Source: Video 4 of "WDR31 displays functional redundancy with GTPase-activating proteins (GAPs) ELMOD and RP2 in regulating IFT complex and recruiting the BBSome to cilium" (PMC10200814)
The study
The authors use the nematode Caenorhabditis elegans, among other systems, to ask what WDR-31, ELMD-1 (ELMOD orthologue) and RPI-2 (RP2 orthologue) do in cilia, including in intraflagellar transport (IFT), the motor-driven traffic of protein particles along cilia.

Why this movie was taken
It is one of a set of live recordings of tagged IFT proteins and motors. The marker is OSM-3::GFP (overexpression transgene, shown in greyscale), a kinesin-2 motor (KIF17 orthologue) that carries IFT from ciliary base towards tip. Three panels, left to right: wild type; wdr-31;elmd-1 double mutant; wdr-31(tm10423);rpi-2;elmd-1 triple mutant. Brackets mark the cilia base, near the top; arrowheads and asterisks are not explained in the caption. The cilia are probably the tail PHA/PHB (phasmid) cilia, as in the matching figure, but the movie is not labelled so. Worms were immobilised with levamisole; epifluorescence, three frames per second, up to 120 frames. No clock; playback speed not stated; frames may repeat. Scale bar 3 µm.

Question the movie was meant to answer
How is OSM-3::GFP distributed and how does it move along the cilia in each genotype?

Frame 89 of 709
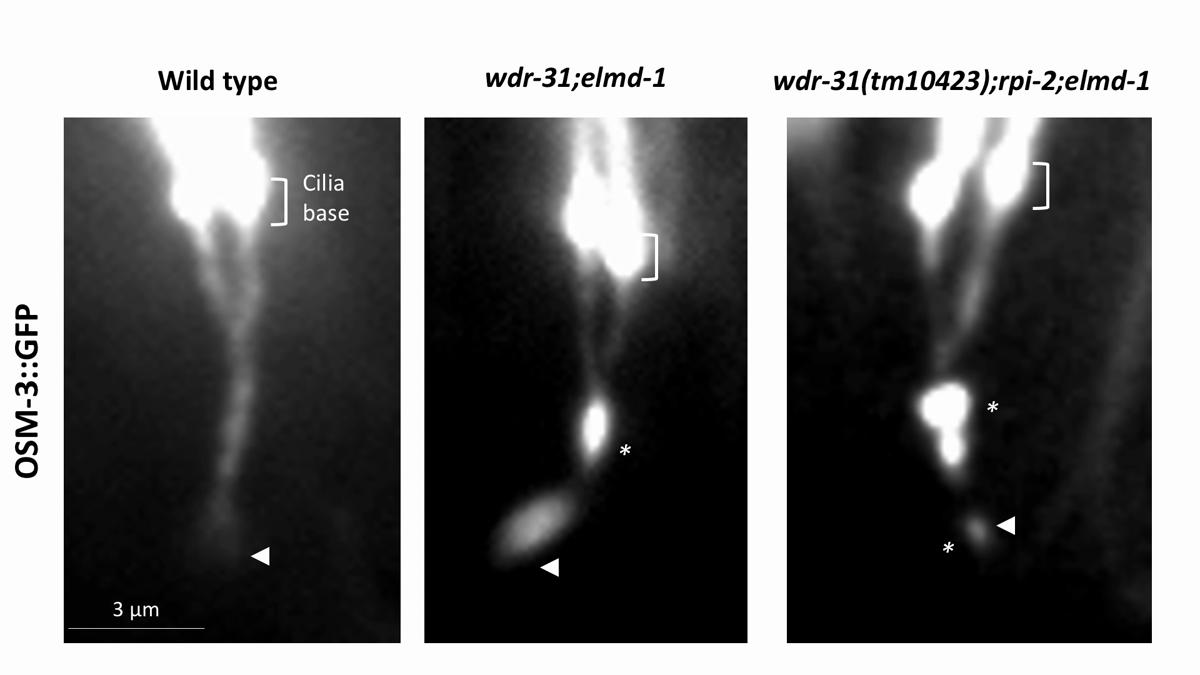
These are sensory cilia, probably the paired PHA and PHB cilia of the worm's tail, which project from the dendrite ends and converge into a shared bundle. In such cilia, other work shows that heterotrimeric kinesin-II and OSM-3 together haul IFT trains through the middle segment. OSM-3 alone then drives them along the distal singlet microtubules, and dynein-2 brings trains back. Steady OSM-3 distribution therefore depends on balanced entry, transport, tip turnaround and return, and the experiment asks whether losing WDR-31, ELMD-1 and RPI-2 upsets that balance.

Wild-type cilia carry OSM-3::GFP as a thin, fairly even signal from the base to a faint tip about 7 µm away, with no large deposit along the way. In the double mutant, the motor is concentrated in a dense clump several micrometres beyond the base and in a large swelling at the distal end. The triple mutant holds a bigger, lobed clump and a small separate spot near its tip. Motor has thus reached distal regions in both mutants, so entry is not abolished; defective turnaround or return could explain the build-up, as could altered distal structure. The saturated base prevents comparison of the pools there, and one frame cannot show whether any motor is moving.

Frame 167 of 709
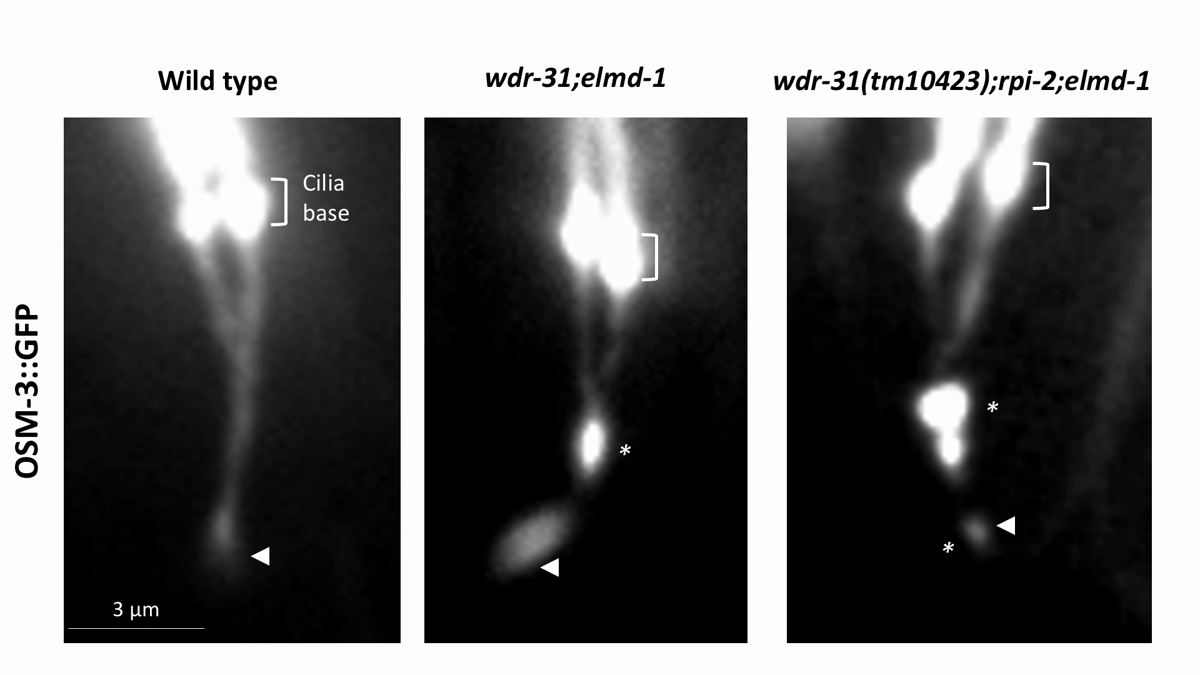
Wild-type cilia send OSM-3 outward in trains that can be followed, while both mutants hold their deposits. Each recorded frame is held for about three movie frames, so this interval covers nearly 9 s. In the wild type, one motor-rich stretch runs along the shaft to the tip, and the tip concentration rises as it arrives. A second starts on the proximal cilia, passes the junction and approaches the tip at about 1.0–1.3 µm/s. The bases drift only about 0.3 µm meanwhile, so this is transport; a small focus change may add to the tip's rise.

In the double mutant, two pulses of motor pass down one proximal cilium to the edge of the clump at about 0.6 µm/s, and one moves along the other at about 0.4 µm/s. Traffic therefore still reaches the deposit, perhaps more slowly than in the wild type. The clump does not visibly grow, and drifts about 0.25 µm distally with its bases. The triple mutant's lobed clump and tip spot keep their place. Retention, or exchange in balance, would explain such steadiness; saturation hides small gains.

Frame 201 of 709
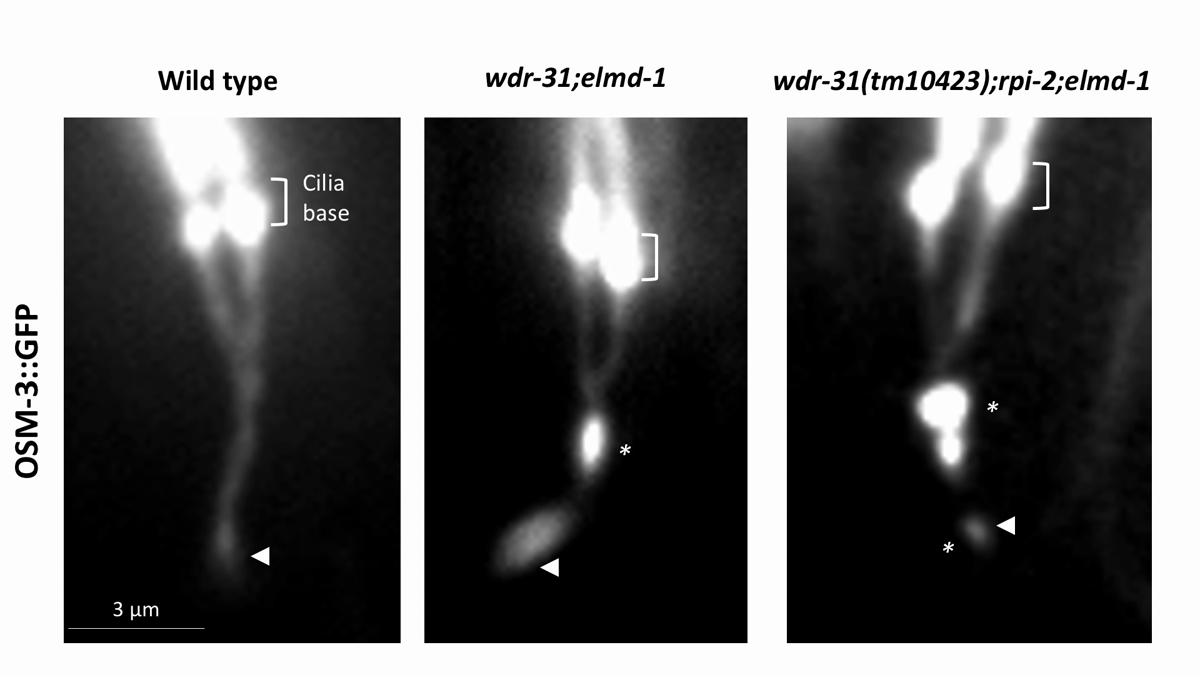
Wild-type cilia carry an OSM-3 train from one proximal cilium through the junction and on along the shared shaft. It covers more than 2 µm at about 1.2 µm/s, while the bases slip distally far less, so drift cannot produce it. A small tip concentration persists and weakens slightly by the end, as turnover would allow, although focus could contribute. The sharper outline of the base swellings does not show motor leaving that pool.

The mutants retain their deposits over the same 3.7 s, in which a train at this speed could cross about half a cilium. The fixed clumps are therefore not moving as trains. In the triple mutant, a faint enrichment creeps along one proximal cilium toward the lobed clump, roughly 0.4–0.5 µm/s, so some traffic probably continues there. Faint motor signal links the base and clump in the double mutant, but no clear pulse can be followed here. Slow clearance or balanced exchange remains possible.

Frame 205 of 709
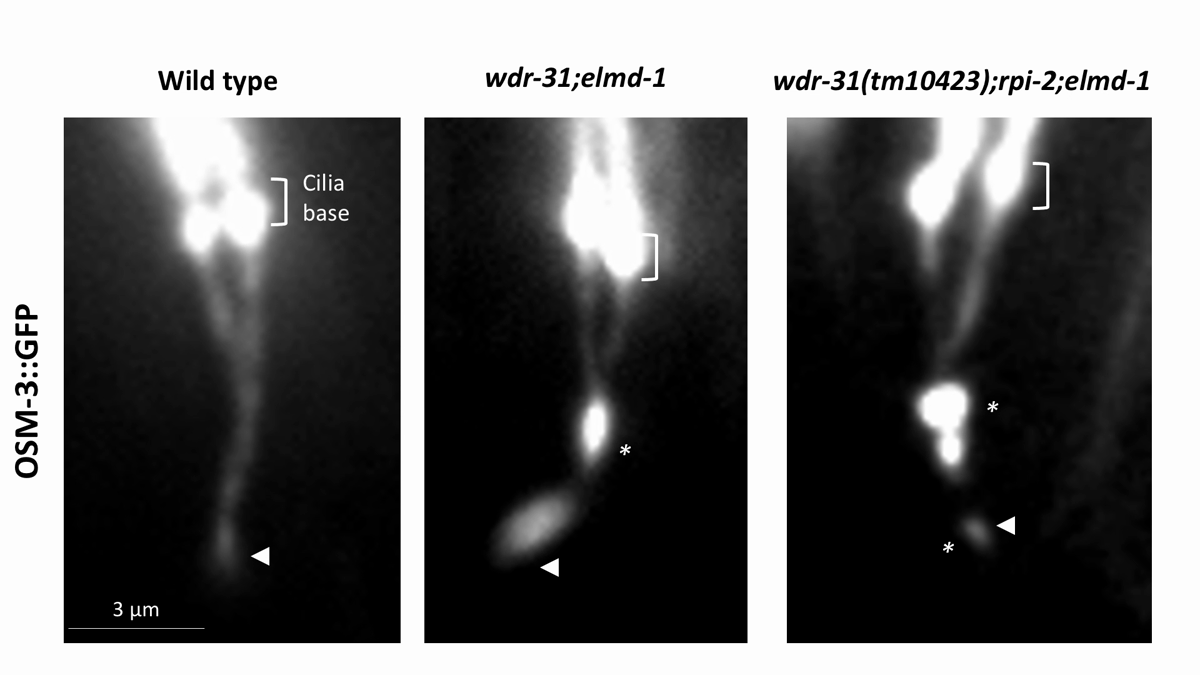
The double-mutant cilia have not transported their OSM-3 deposits here. Bases, mid-cilium clump and distal swelling all step about 0.25 µm toward the dendrite together, and the image returns to the one shown at frame 89. The recording has therefore restarted: its end now sits beside its beginning. Read alone, the clump's displacement could be mistaken for retrograde IFT.

The join gives a useful comparison. The recording holds 38 images, nearly 13 s at three frames per second, and the clump keeps its distance from the bases across that time to within about 0.1 µm. IFT at roughly 1 µm/s could cross the cilium in that time, so the motor in the clump is held there or replaced as fast as it leaves. The broader clump and straighter proximal cilia belong to the start of the recording, not to newly arriving motor.

The triple mutant's clump and tip spot stay put. In the wild type, OSM-3 is enriched just beyond the base on one cilium, with little change elsewhere.

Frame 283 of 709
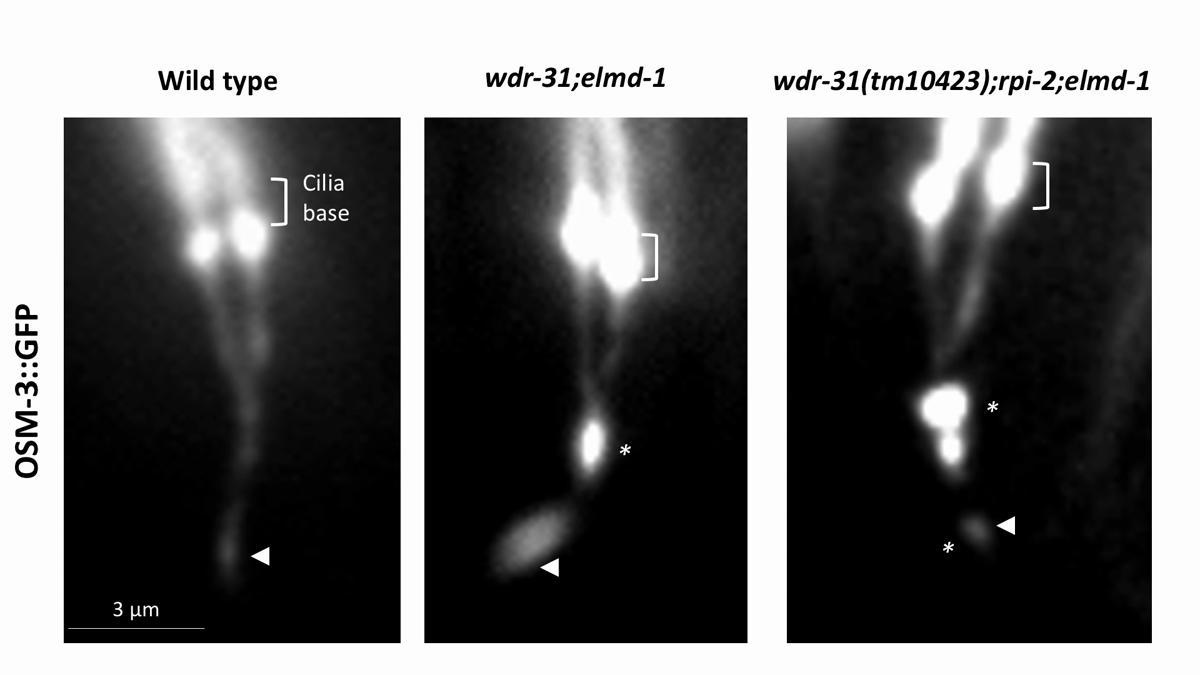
Wild-type cilia keep OSM-3 in circulation through successive trains. One moves from just beyond the base toward the junction, about 1.5 µm at 1.0 µm/s. Another forms where the cilia meet and advances a further 1.3 µm along the shaft at nearly 0.9 µm/s. A short streak then points back toward the junction and could be motor returning, but one such streak does not establish it. The tip concentration fades and partly recovers, as departure and new delivery would produce. By the end, a compact patch has gathered on one proximal cilium just above the junction. Dendrites and shaft dim throughout, probably from bleaching, so this does not show motor leaving the base.

In the triple mutant, the faint enrichment on one proximal cilium reaches the lobed clump at about 0.5 µm/s, yet the clump does not visibly grow. Its tip spot fades along with the background, as bleaching would do. The double mutant replays the start of its recording, with pulses passing down the proximal cilia and its clump and swelling drifting with their bases.

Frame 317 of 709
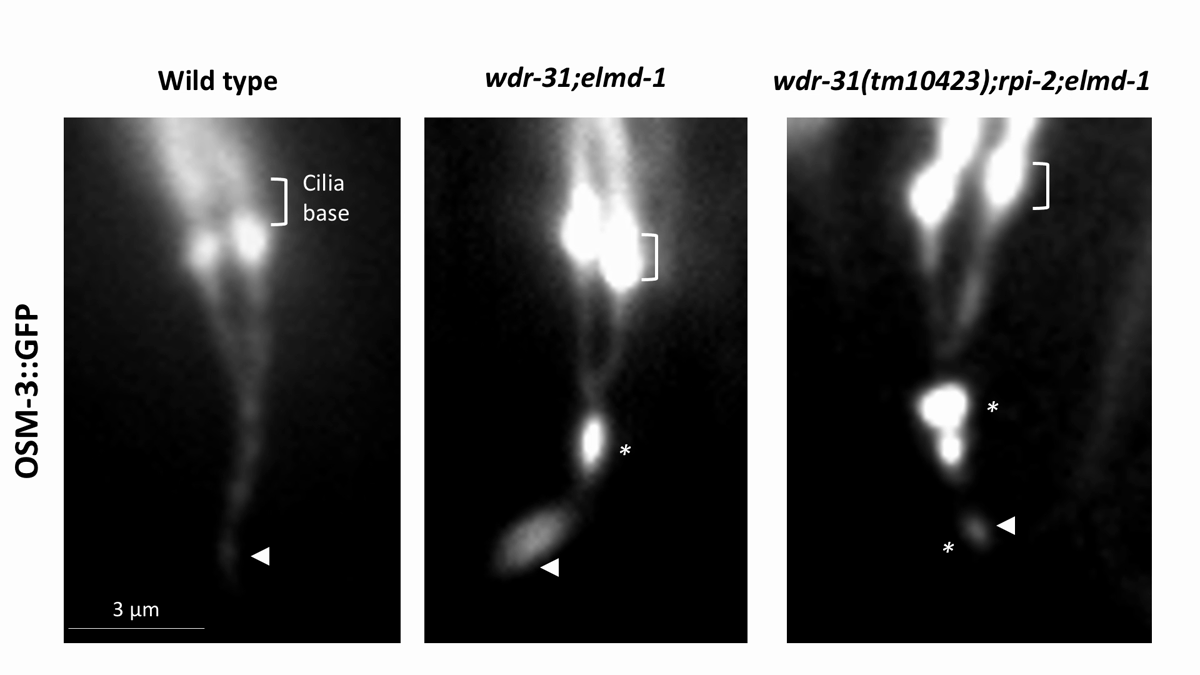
Wild-type cilia clear one local OSM-3 enrichment and begin moving another. The compact patch on one proximal cilium just above the junction fades within about a second without travelling measurably, so dispersal, overlapping trains or focus could explain it. Near the end, a motor-rich stretch beyond the junction starts to advance along the shaft, roughly in line with the 1 µm/s of earlier trains. The tip concentration meanwhile weakens. The dendrites and bases dim gradually, so bleaching may explain some of the tip's loss and it does not measure motor leaving.

Both mutants retain their deposits over this interval of nearly 4 s. The double mutant's clump and swelling barely change, and the triple mutant's lobed clump and faint tip spot remain, so the spot's fading has not led to clearance. Motor signal closer to the base fluctuates in both, but no pulse can be followed into either clump here. Retention or balanced exchange would hold the deposits steady.

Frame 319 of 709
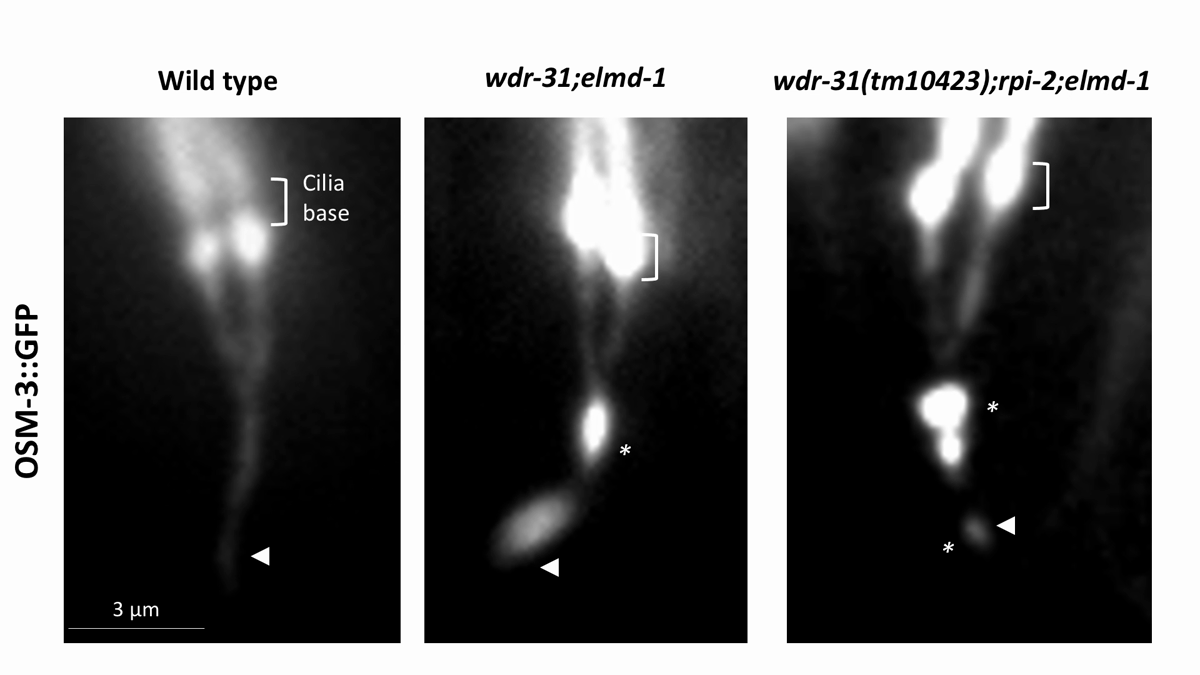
The double-mutant recording restarts again, so its cilia have not moved OSM-3 here. Bases, mid-cilium clump and distal swelling all step about 0.25 µm toward the dendrite at once, keeping their spacing, and the image matches the one shown at frame 205. Retrograde transport would instead carry the clump toward a base that stayed put. Because this is the same footage, the survival of the deposits through a second pass is not independent evidence that the motor is held in the cilium.

The straighter proximal cilia and slightly broader clump are those of the recording's first image, and do not show newly arrived motor.

The triple mutant's bases, lobed clump and tip spot stay in place. In the wild type, the motor-rich stretch that left the junction lies farther along the shaft, with no other clear change in so short an interval.

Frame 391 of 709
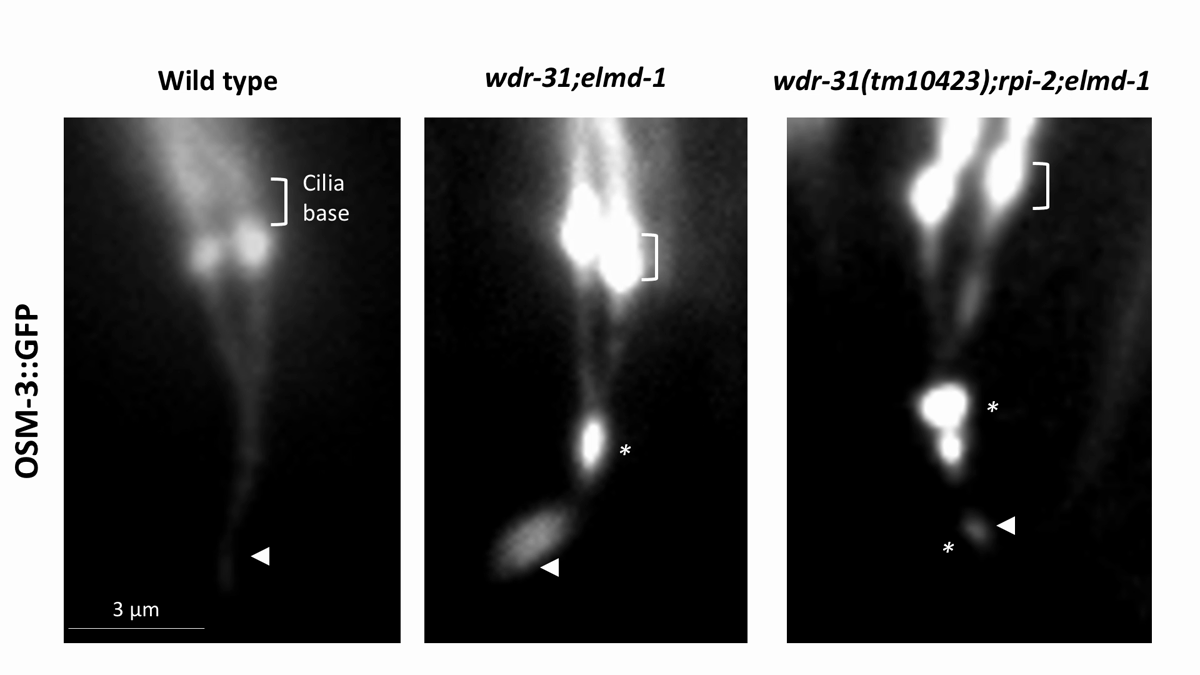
Wild-type cilia carry an OSM-3 train along the distal shaft to the tip. The motor-rich stretch that had left the junction advances nearly 3 µm at about 0.9 µm/s while the bases stay still; the shaft behind it dims, and the tip strengthens as it arrives and then fades again. Motor next gathers where the two cilia meet, and shorter enrichments appear farther along the shaft. This is direct evidence of delivery to the tip; the fading fits departure, though bleaching continues and no returning train is resolved.

The double mutant repeats its recording. Its pulses pass down one proximal cilium toward the clump at about 0.6 µm/s, and bases, clump and swelling drift about 0.25 µm distally together, so the deposits gain no ground along the cilium. Persistence across repeats is not new evidence of retention.

The triple mutant's lobed clump and tip spot stay put while OSM-3 signal in the proximal cilia fluctuates, still allowing traffic to reach a deposit that neither visibly grows nor clears.

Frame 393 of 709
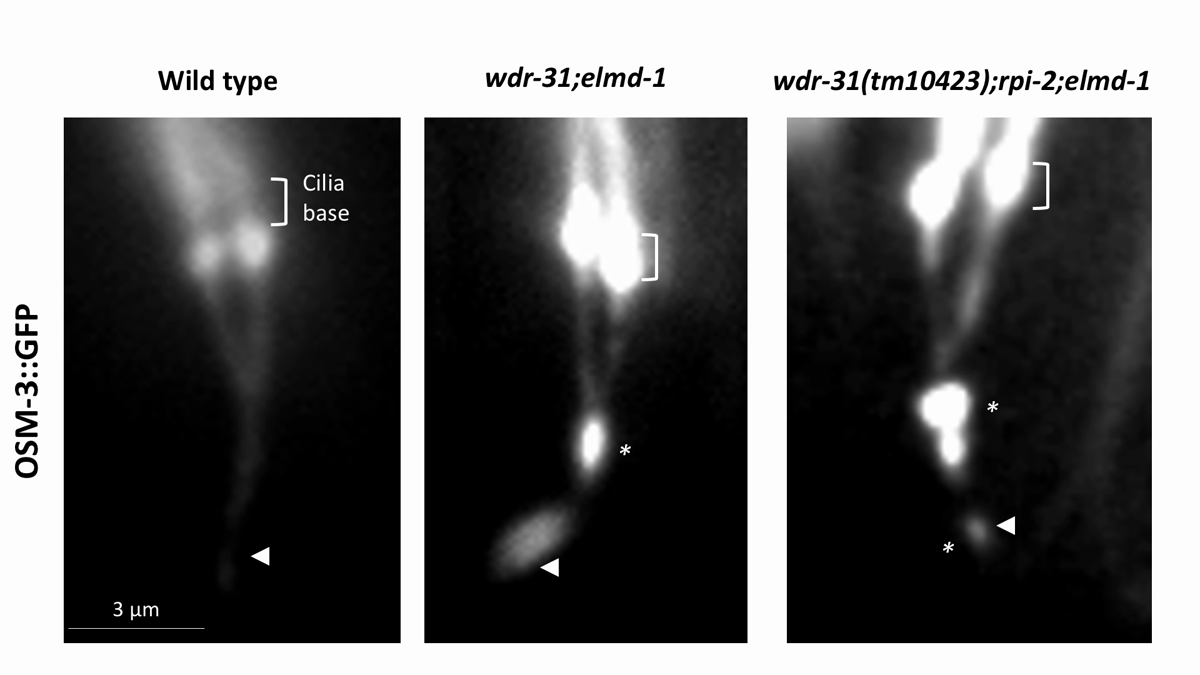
The triple mutant has not taken up new OSM-3 here. The dendrite ends, bases, proximal cilia and tip spot all brighten together, and so do the background and a faint structure well away from the cilia. IFT, which moves motor from one place to another, could not do this. The panel has restarted, returning from a bleached last image to the image shown at frame 89.

The recording holds 100 images, about 33 s, and the lobed clump keeps its place and outline from its start to its end. IFT could cross the cilium several times in that period, so retention or balanced exchange must hold the motor there, although saturation would hide modest growth or loss. Before the cut the tip spot had faded in step with its surroundings, so it had lost fluorescence rather than demonstrably lost motor. The compact motor patch on one proximal cilium becomes a longer stretch, but across a cut this cannot be read as movement.

Wild-type and double-mutant OSM-3 hardly change.

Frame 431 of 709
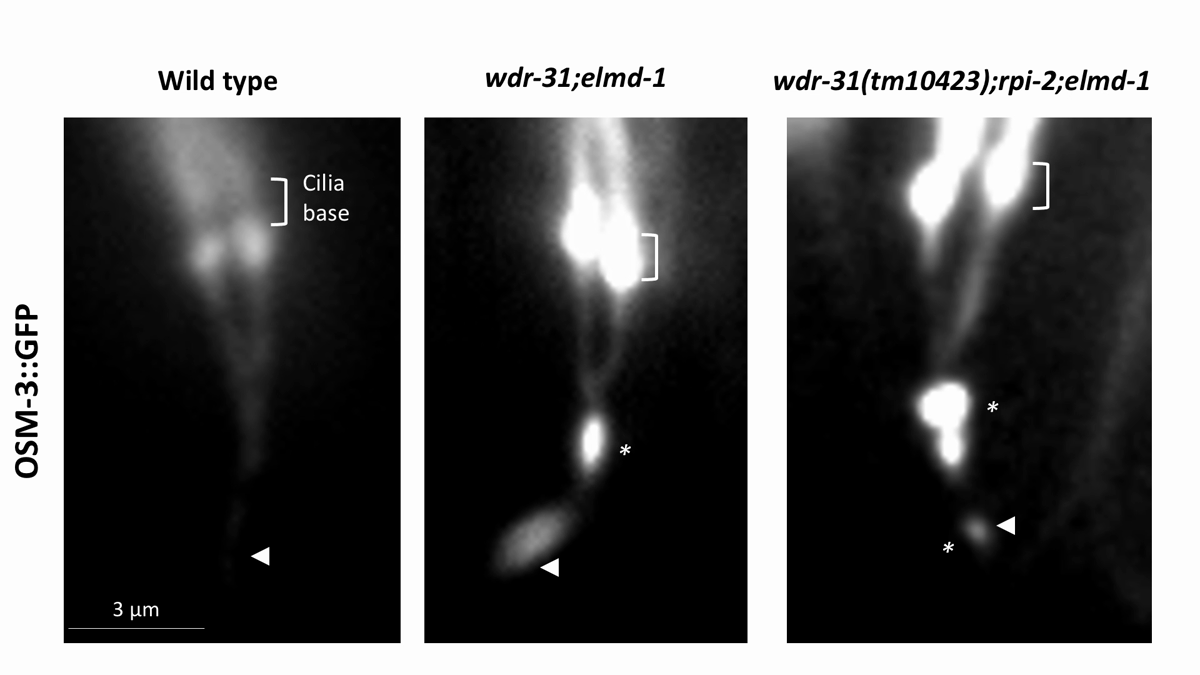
Wild-type cilia deliver OSM-3 to their tips again without forming a deposit. A motor-rich stretch partway along the shaft advances about 2 µm to the tip at roughly 0.75 µm/s, leaving a dim shaft behind it, while another enrichment gathers at the junction. By the end the bright signal stops partway along and the distal shaft holds little motor. This fits intermittent trains with gaps between them, although bleaching makes the thin distal segment fainter too.

Both mutants hold their clumps and distal signals in place through these 4 s while OSM-3 fluctuates closer to the base. In the double mutant, a patch on one proximal cilium gives way to more even signal along both. In the triple mutant, now replaying its start, the stretch on one proximal cilium varies in strength and length. Neither change can be followed as a train into the clump here. The deposits neither visibly grow nor clear, so retention or balanced exchange remains the better reading, with saturation able to hide small gains.

